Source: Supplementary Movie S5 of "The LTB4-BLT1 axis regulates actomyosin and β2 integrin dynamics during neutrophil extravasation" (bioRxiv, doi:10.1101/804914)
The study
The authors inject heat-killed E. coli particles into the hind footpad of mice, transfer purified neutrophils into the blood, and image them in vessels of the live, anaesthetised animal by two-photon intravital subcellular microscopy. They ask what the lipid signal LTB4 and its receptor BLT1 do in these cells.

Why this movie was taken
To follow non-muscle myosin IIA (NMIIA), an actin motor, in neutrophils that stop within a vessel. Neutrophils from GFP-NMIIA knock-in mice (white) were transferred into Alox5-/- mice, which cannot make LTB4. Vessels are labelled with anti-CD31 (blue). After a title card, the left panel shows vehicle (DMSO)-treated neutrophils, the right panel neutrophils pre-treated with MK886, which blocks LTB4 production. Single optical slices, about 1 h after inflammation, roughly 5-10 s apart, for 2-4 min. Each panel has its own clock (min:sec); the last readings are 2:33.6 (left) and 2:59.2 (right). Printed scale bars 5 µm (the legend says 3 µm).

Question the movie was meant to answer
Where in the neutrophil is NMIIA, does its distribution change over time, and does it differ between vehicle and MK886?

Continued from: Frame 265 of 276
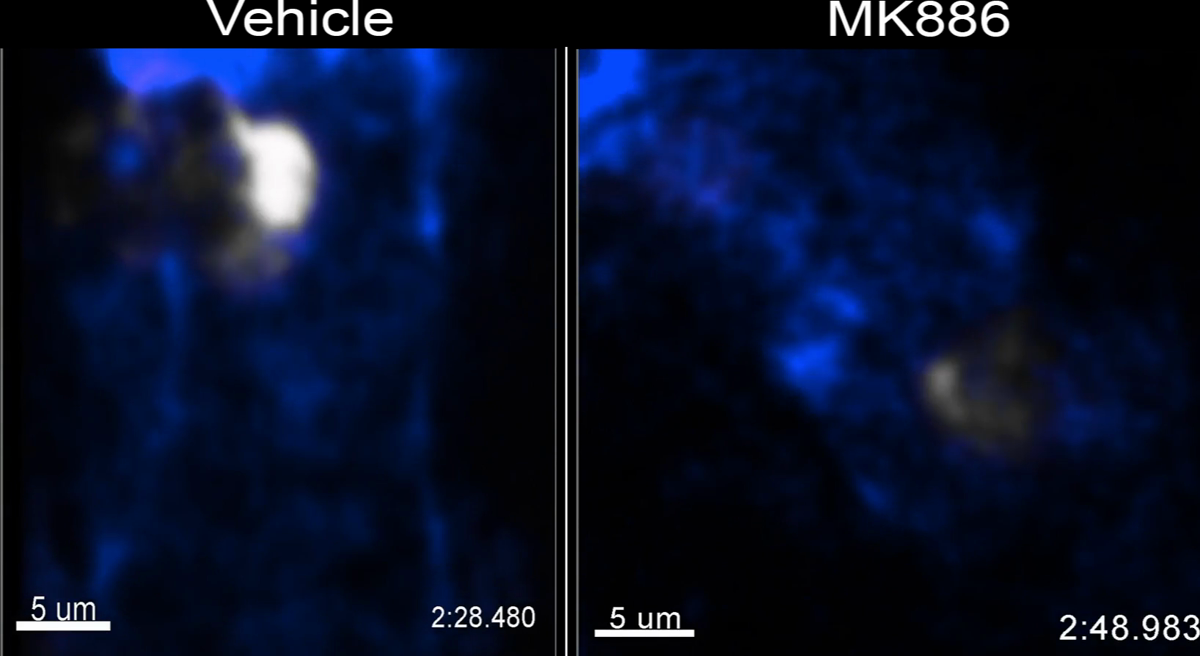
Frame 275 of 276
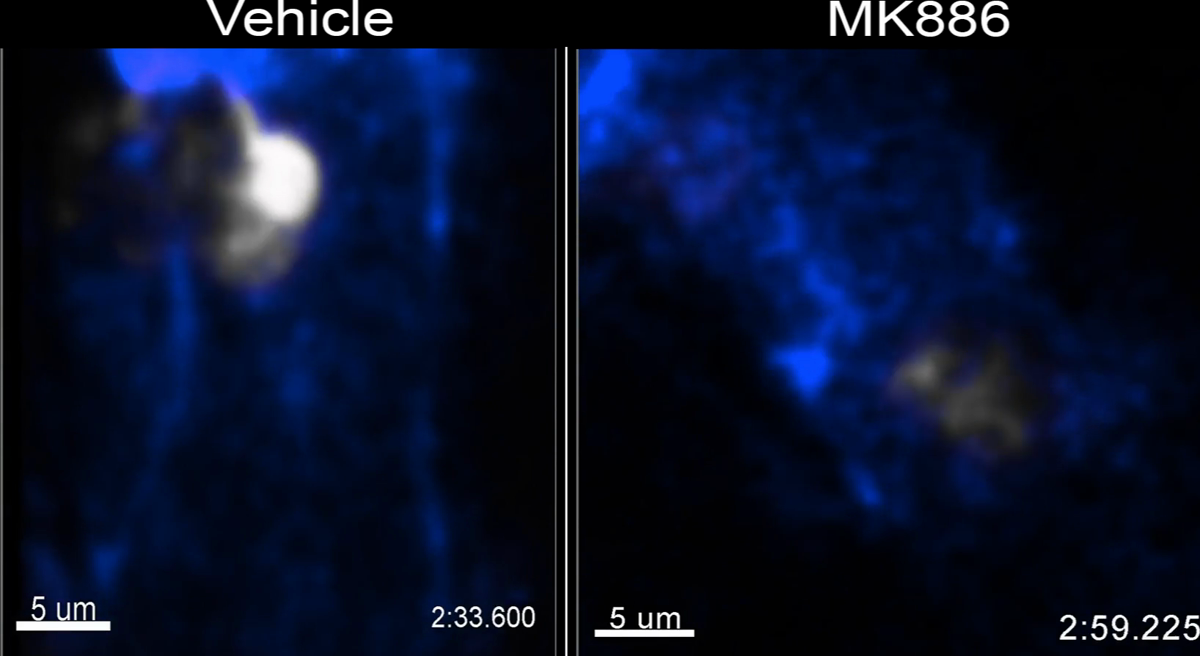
The vehicle neutrophil's dense rear now rounds into a knob while motor appears in the parts around it. In 5 s the NMIIA-packed bean shortens from about 6 to 5 µm, but its outer flank stays put, so it condenses without clear movement towards the wall. The strand at its inner corner lengthens and thickens into a curved NMIIA band reaching the wall, probably cortex under tension. The lobe beside the old rear brightens around a darker centre; motor redistribution, displaced cytoplasm or a slice shift could explain this. The outer nub does not advance, so the movie ends without proving exit.

Over 10 s, the MK886 neutrophil first rounds up, then becomes irregular, extending roughly 1.4 µm towards the nearly fixed CD31-bright spot. Its NMIIA focus breaks into a patchy diagonal band, and the far edge barely follows.

In this pair, the vehicle cell sustains a myosin-rich rear through elongation and retraction, whereas the MK886 cell's asymmetry keeps re-forming and fading as the cell drifts. That fits LTB4 stabilising polarity. However, the MK886 cell now gives only about a third of its starting NMIIA signal, probably because much of it has left the slice, so its late patterns are weak evidence, and one cell per treatment cannot establish the effect.

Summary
In a crawling neutrophil, actin extends the front and NMIIA contracts the rear; LTB4, made and sensed by neutrophils, may help keep that asymmetry in place. The vehicle cell begins with NMIIA mid-cell and along its flanks, and the end that will become its front first draws in by about 2 µm. By 0:36 that end forms a lobe, and from about 0:46 to 1:12 it stretches the cell from 14 to 19.5 µm by the printed bar while NMIIA gathers into a rear crescent, then a dense knob. From 1:12 to 2:03 the rear travels toward a slowing, then stalled front and the cell shortens, probably because contraction overcomes rear adhesion. An NMIIA-poorer bulge appears beside the front by about 1:22, reaches beyond the line of the CD31-marked wall by about 1:32 and stops advancing by about 2:13. By 2:34 the rear is a compact knob facing it. This suggests transmigration, but exit is not shown. The MK886 cell stays compact from 0:20 to 2:59. Its NMIIA caps, foci and networks form and fade, and it drifts about 7 µm, roughly one cell diameter, from the fixed CD31-bright spot by 2:28, without building a lasting contractile rear. Its NMIIA signal falls to about a third, mostly between 1:53 and 2:18, with CD31 steady.

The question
The movie answers this partly. NMIIA lies at the cortex and inside the cell, and its distribution clearly changes. In the vehicle cell it moves from mid-cell and flanks (frames 91-133) to a crescent (159), a packed rear (175-217) and a dense knob (255-275), with weaker signal at the front. In the MK886 cell it alternates between a crescent (133), a polar cap (147), a patchy network (159-181) and bands (243-275). The cells therefore differ in how strongly and how long NMIIA polarises, rather than in whether it can, or whether the cell can move at all. In other work, MK886 removed the gain in directionality that neutrophil-like cells show after a constriction (PMC12922757), which fits LTB4 sustaining polarity. One cell per treatment, the MK886 cell's probable exit from the slice, near-saturated vehicle rear signal and possibly different cell stages prevent attributing the difference to LTB4.

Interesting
1. The vehicle cell's NMIIA-rich rear appears to turn from along the vessel to across it after the front stalls (frames 205-275). One contractile pole may serve both crawling and wall crossing. Transmigrating T cells also keep myosin IIA at the rear and need it to squeeze the nucleus through (PMC3777879). Confidence is moderate for the turn, low for its role, since the knob finally condenses almost in place. Three-dimensional imaging with labelled nucleus and actin, plus local myosin inhibition, would test it.

2. The future front fills with NMIIA early, as a rounded lobe (frames 121-133), before the motor concentrates at the rear. It may begin as a pressure-driven bleb, or carry the front myosin network reported in neutrophils migrating in vivo (PMC13015316, a preprint). Confidence is low. Faster imaging of membrane, actin and myosin together would distinguish these: a bleb should detach from its cortex first.

3. The MK886 cell's NMIIA bias stays on one side until about 1:27 even as it weakens, then swings toward the edge that draws in as the cell drifts (frames 91-167, then 205-265). A polarity memory, perhaps from adhesion or the microtubule-organising centre, might survive without LTB4 but be easily redirected. Confidence is low because slice height varies and the late signal is weak. Tracking both structures in volume, across many cells and with added LTB4, would test memory and stabilisation.

